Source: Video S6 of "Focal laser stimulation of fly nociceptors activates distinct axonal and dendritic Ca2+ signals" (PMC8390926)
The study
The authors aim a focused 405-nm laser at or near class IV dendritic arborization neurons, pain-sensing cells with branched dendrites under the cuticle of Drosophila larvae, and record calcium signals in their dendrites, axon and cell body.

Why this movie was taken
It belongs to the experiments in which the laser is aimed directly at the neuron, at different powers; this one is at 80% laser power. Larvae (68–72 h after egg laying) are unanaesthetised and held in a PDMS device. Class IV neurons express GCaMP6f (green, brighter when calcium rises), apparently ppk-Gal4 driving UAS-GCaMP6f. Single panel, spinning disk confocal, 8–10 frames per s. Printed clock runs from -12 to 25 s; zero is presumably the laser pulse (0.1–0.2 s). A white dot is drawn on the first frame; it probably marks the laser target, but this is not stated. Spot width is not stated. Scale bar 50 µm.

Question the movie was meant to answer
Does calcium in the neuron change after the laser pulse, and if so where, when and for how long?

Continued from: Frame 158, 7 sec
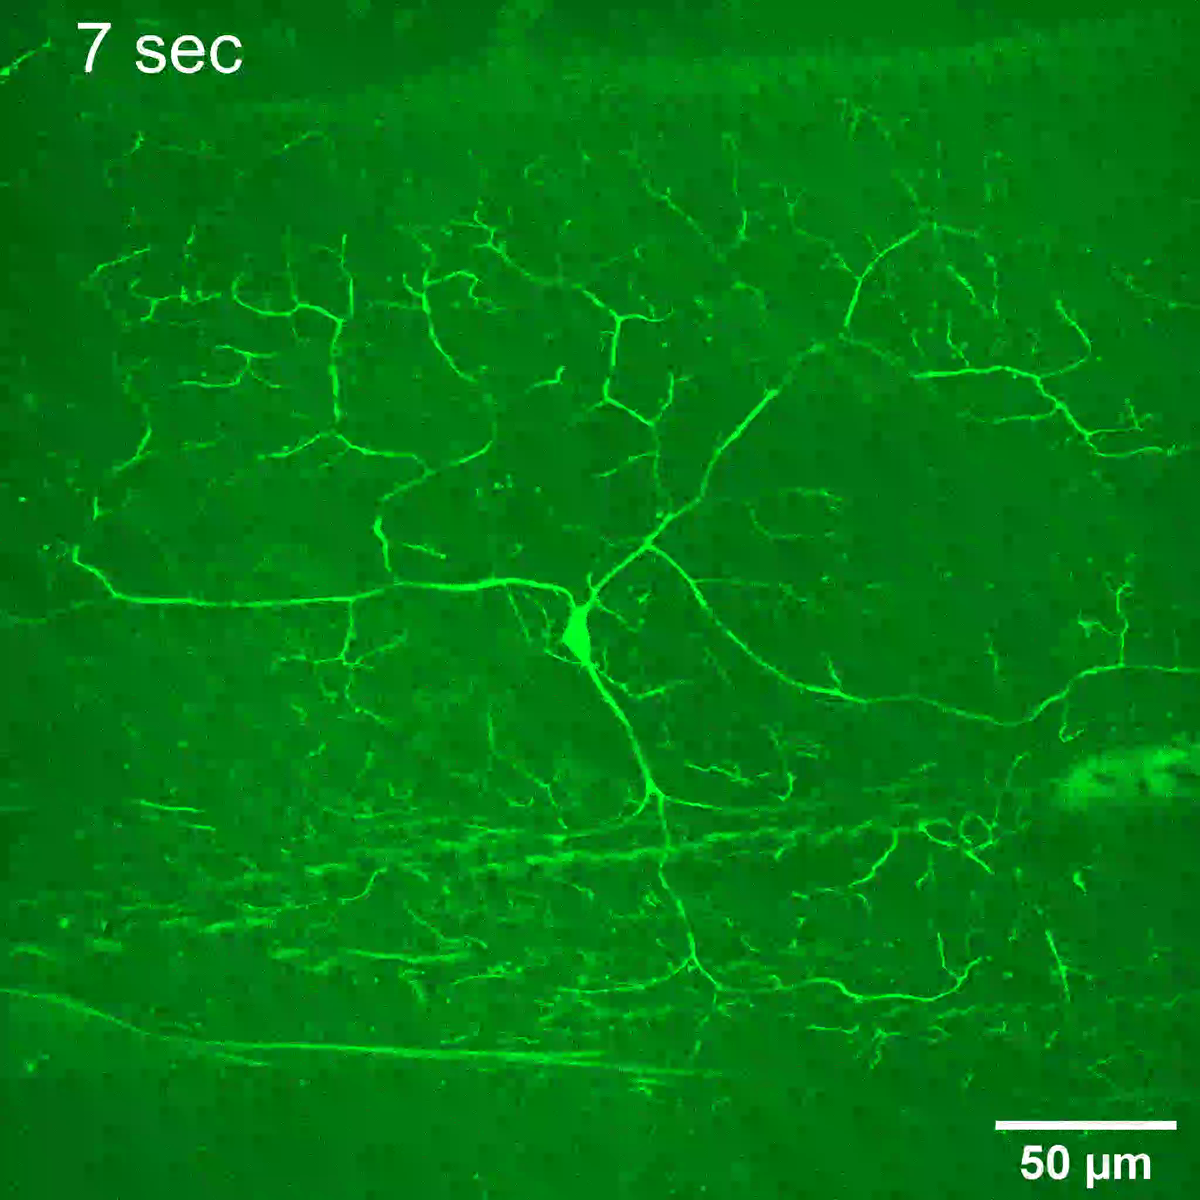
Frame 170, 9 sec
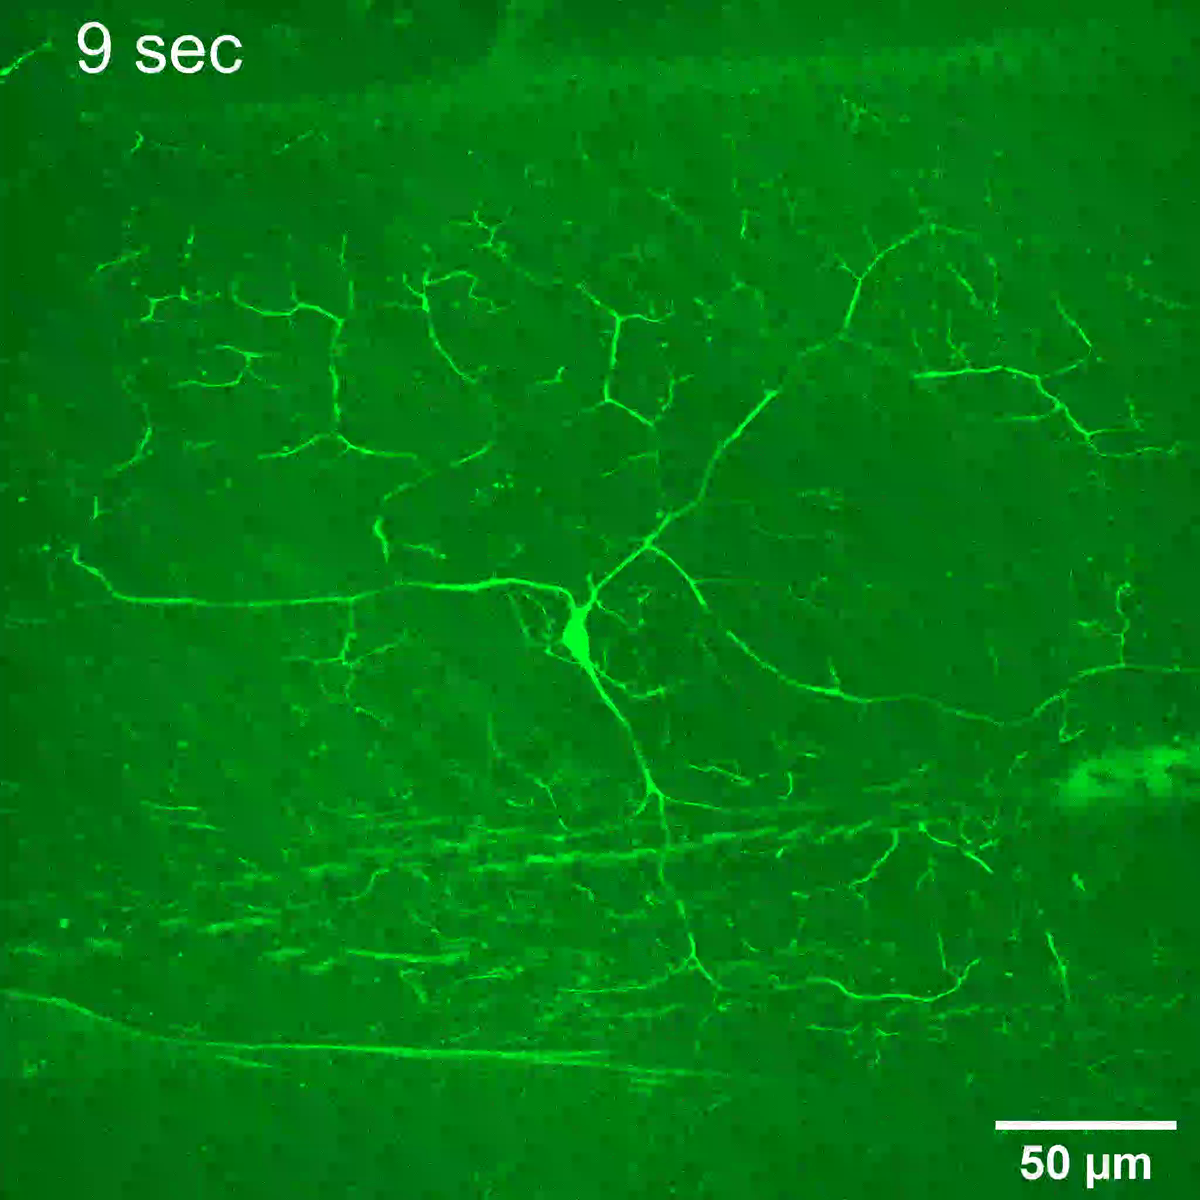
The neuron goes on clearing dendritic calcium, and the decline probably now includes its primary dendrites. About 9 s after the pulse, the trunk running from the soma past the serrated rows looks thinner and dimmer, as do parts of the other two main dendrites. Many twigs have broken up on all sides, yet much of the arbor remains easier to trace than at rest.

This fourth loss again comes in one step after more than a second of stillness, and the cuticle folds soften too, so neither its speed nor any difference between thick and thin branches can be trusted. A few fine processes beside the soma even become clearer.

In other neurons GCaMP6f decays in under a second after brief firing, so its kinetics alone, which I offered earlier, poorly explain so long a tail. Slow extrusion or continued entry is likelier. Release from internal stores is less so: in other work the heat-evoked dendritic rise in these cells was unchanged in IP3-receptor and ryanodine-receptor mutants (PMC4786431). The soma remains bright near the display's ceiling, and the neuron moves by less than a micrometre.

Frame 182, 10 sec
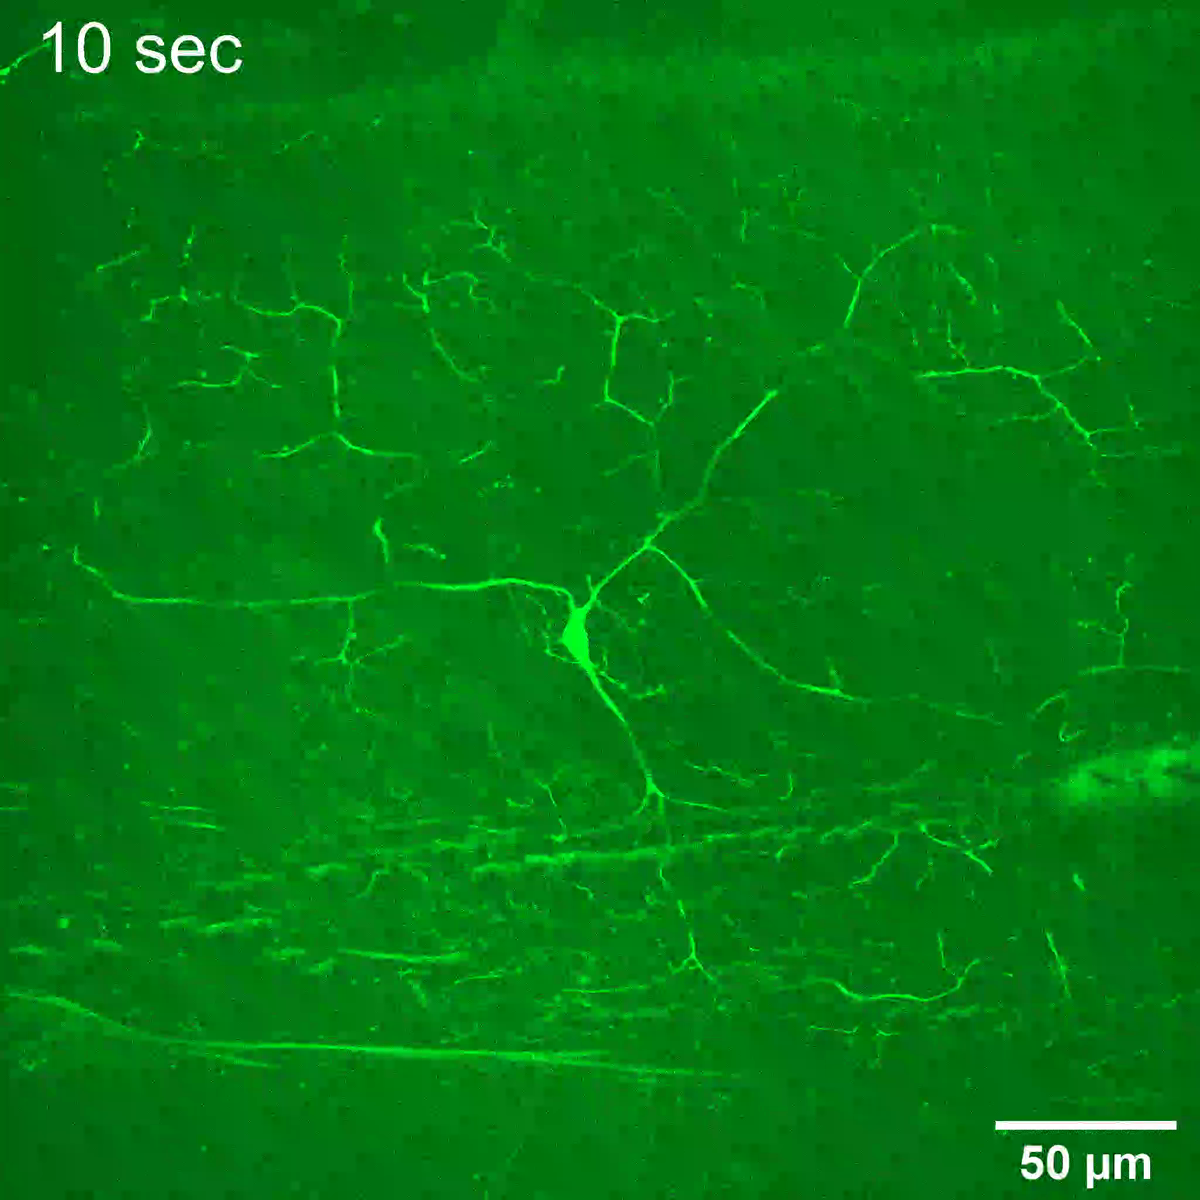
The neuron probably continues to clear calcium 10 s after the presumed pulse, and the loss now leaves gaps along its long dendrites. Both outer branches of the forked dendrite become interrupted far from the soma, and the trunk crossing the serrated rows fades beyond them, as do its side branches. Much of the arbor still shows more signal than at rest, so recovery remains incomplete.

These gaps are unlikely to be severed dendrites. Pieces beyond them stay bright and in place, without obvious swelling or beading, and in other work injured class IV dendrites fragment over hours. Stretches that are thinner, or lie slightly deeper in the epidermis, would drop below detection first as GCaMP6f dims.

The loss again arrives in one step after about a second of stillness, with softer cuticle folds, so it cannot time the decline. The soma stays bright and possibly saturated, and the larva makes no clear movement.

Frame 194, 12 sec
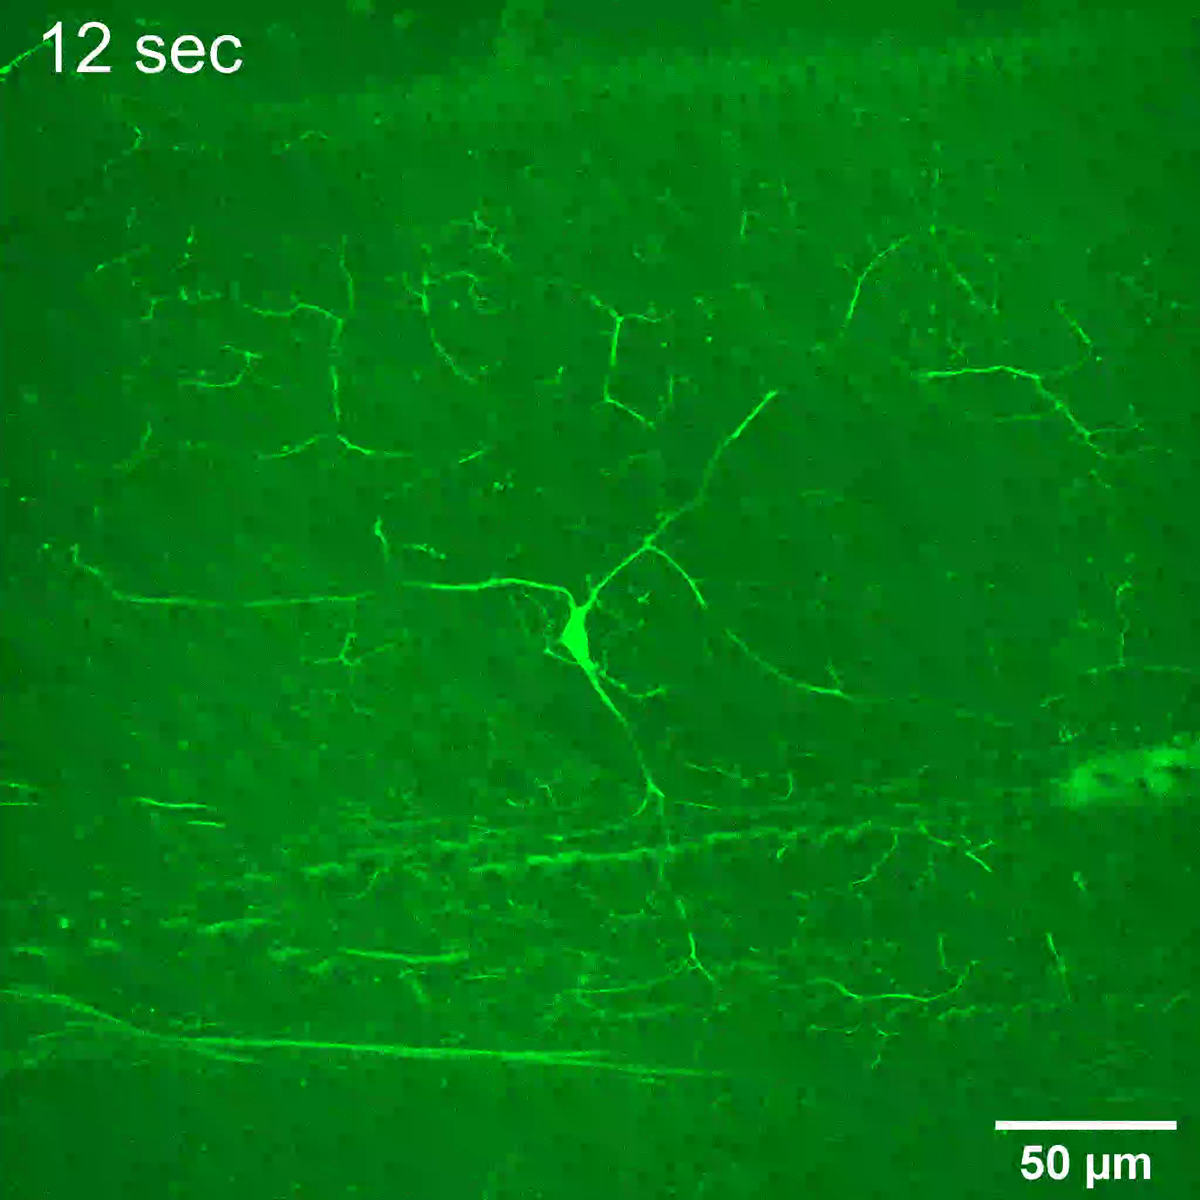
The neuron probably keeps clearing calcium throughout its arbor, and 12 s after the pulse the fading reaches dendrite stretches closer to the soma. A gap in the inner part of the forked dendrite's lower branch, about 40 µm from the cell body, widens, the long side dendrite is interrupted partway along, and fine twigs beside the soma dim. Yet several distal segments beyond these gaps remain bright, so the loss is not a front retreating from tips to soma. That would fit each stretch removing calcium through its own membrane pumps, exchangers and uptake into the ER. The lower branch was broken at the same place before the pulse, though, so there it more likely dips out of focus and simply drops below detection first.

The drop again comes in one step after more than a second of near stillness, so its timing remains unreliable. Here the cuticle does not simply soften: some rows fade while a pair of short streaks sharpens and the long streak splays at one end, so slight local movement may contribute. The soma stays bright near the display's ceiling.

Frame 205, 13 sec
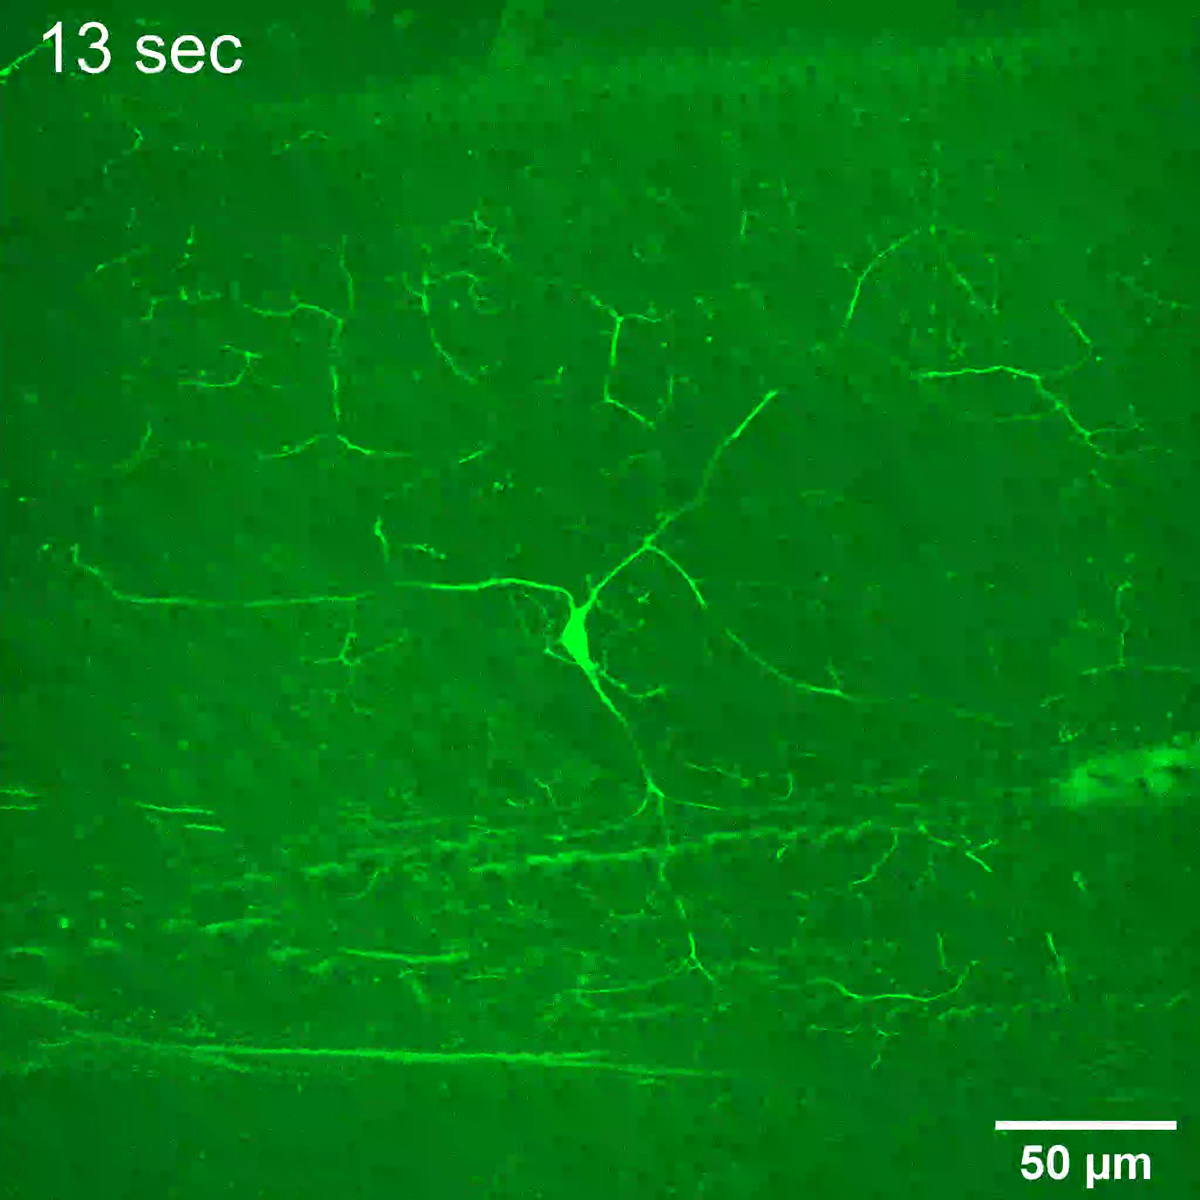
The neuron shows no further loss of calcium over this second, but this says little about clearance. GCaMP6f holds nearly steady in the three main dendrites and most distal twigs, and the arbor is still easier to trace than at rest, so recovery remains incomplete about 13 s after the pulse. Every loss so far has arrived in a step about 1.5 s after the last, with a change of grain over the whole field, and no such step falls in this interval. The pause is therefore probably compression holding the picture still over a continuing decline, rather than pumps and exchangers slowing.

The gaps in the long side dendrite and the forked dendrite's lower branch look slightly bridged. That small change is no evidence of renewed firing, but it weakens any reading of the gaps as separate sites of calcium removal; compression or focus probably contributed.

Only the long streak clearly changes: its splayed end fades and breaks up late in the interval while the soma and dendrites hold position. A small local body-wall movement or focus shift is likely, not an escape response.

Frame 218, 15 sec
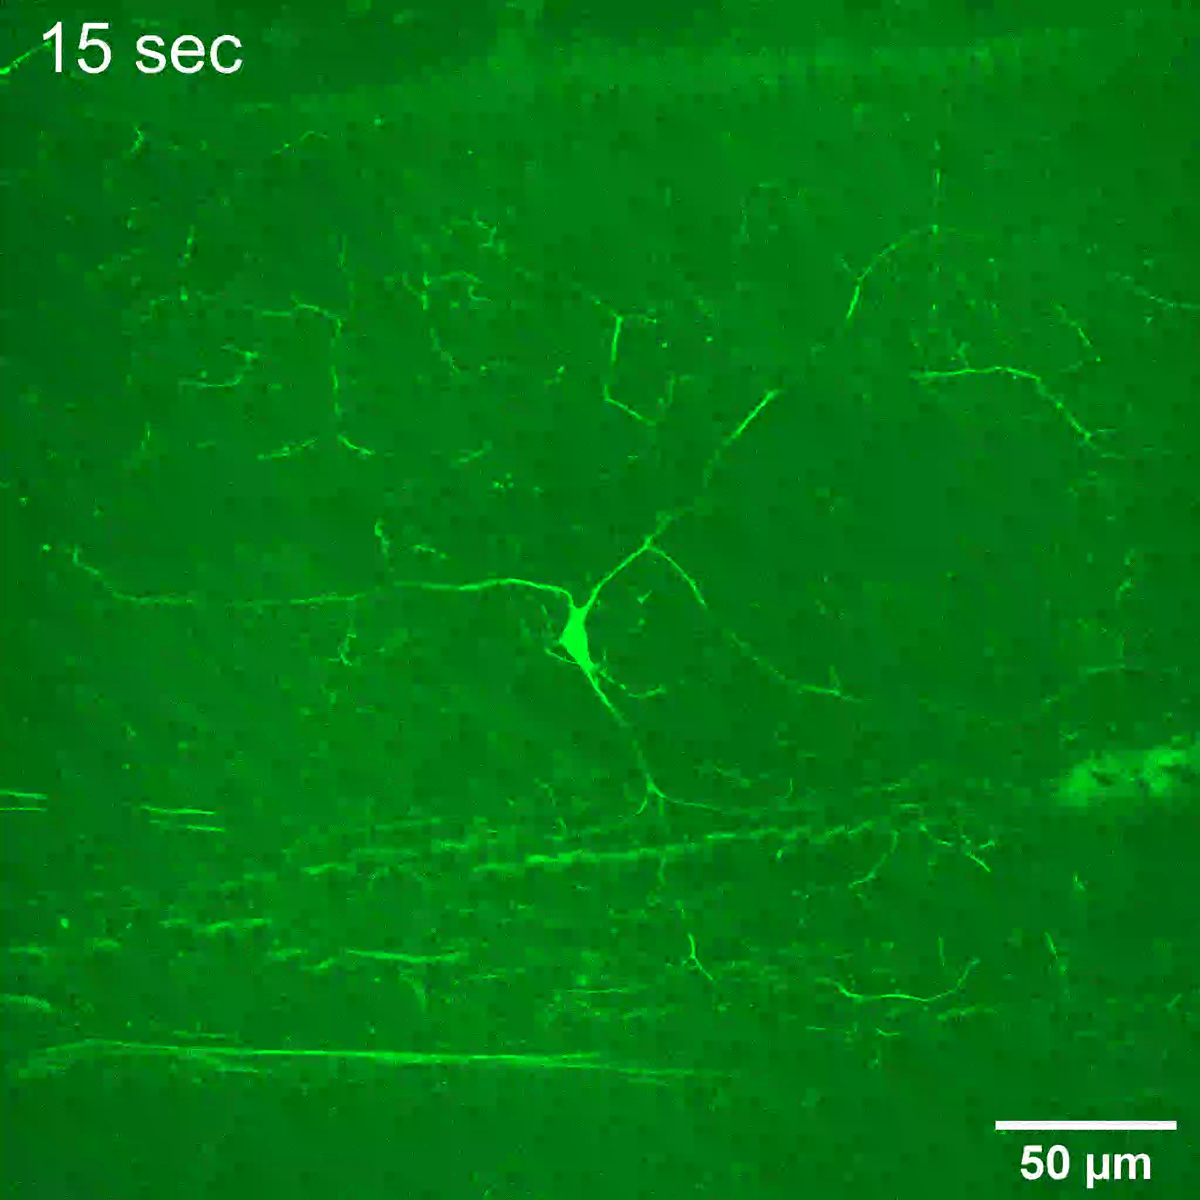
The neuron probably goes on losing dendritic calcium, 15 s after the pulse. GCaMP6f dims in both outer branches of the forked dendrite, one now interrupted midway, and in the trunk on both sides of where it crosses the serrated rows. The long side dendrite thins and many twigs break up, while the primary stems next to the soma stay traceable. The dendrite stretches that could be traced at rest have come back to about the brightness they had just before the pulse, whereas the fine arbor is still clearer than at rest. Pumps and exchangers are probably still lowering calcium.

The fading comes in two steps about 1.5 s apart, each after more than a second of near stillness and the second with softer cuticle folds, so its timing stays unreliable. A few distal segments hold or sharpen, so focus may contribute too.

The soma stays bright near the display's ceiling, leaving its recovery unknown. The long streak tightens early, well before the larger fading step, and the soma does not move; this local shift therefore does not explain the dimming.

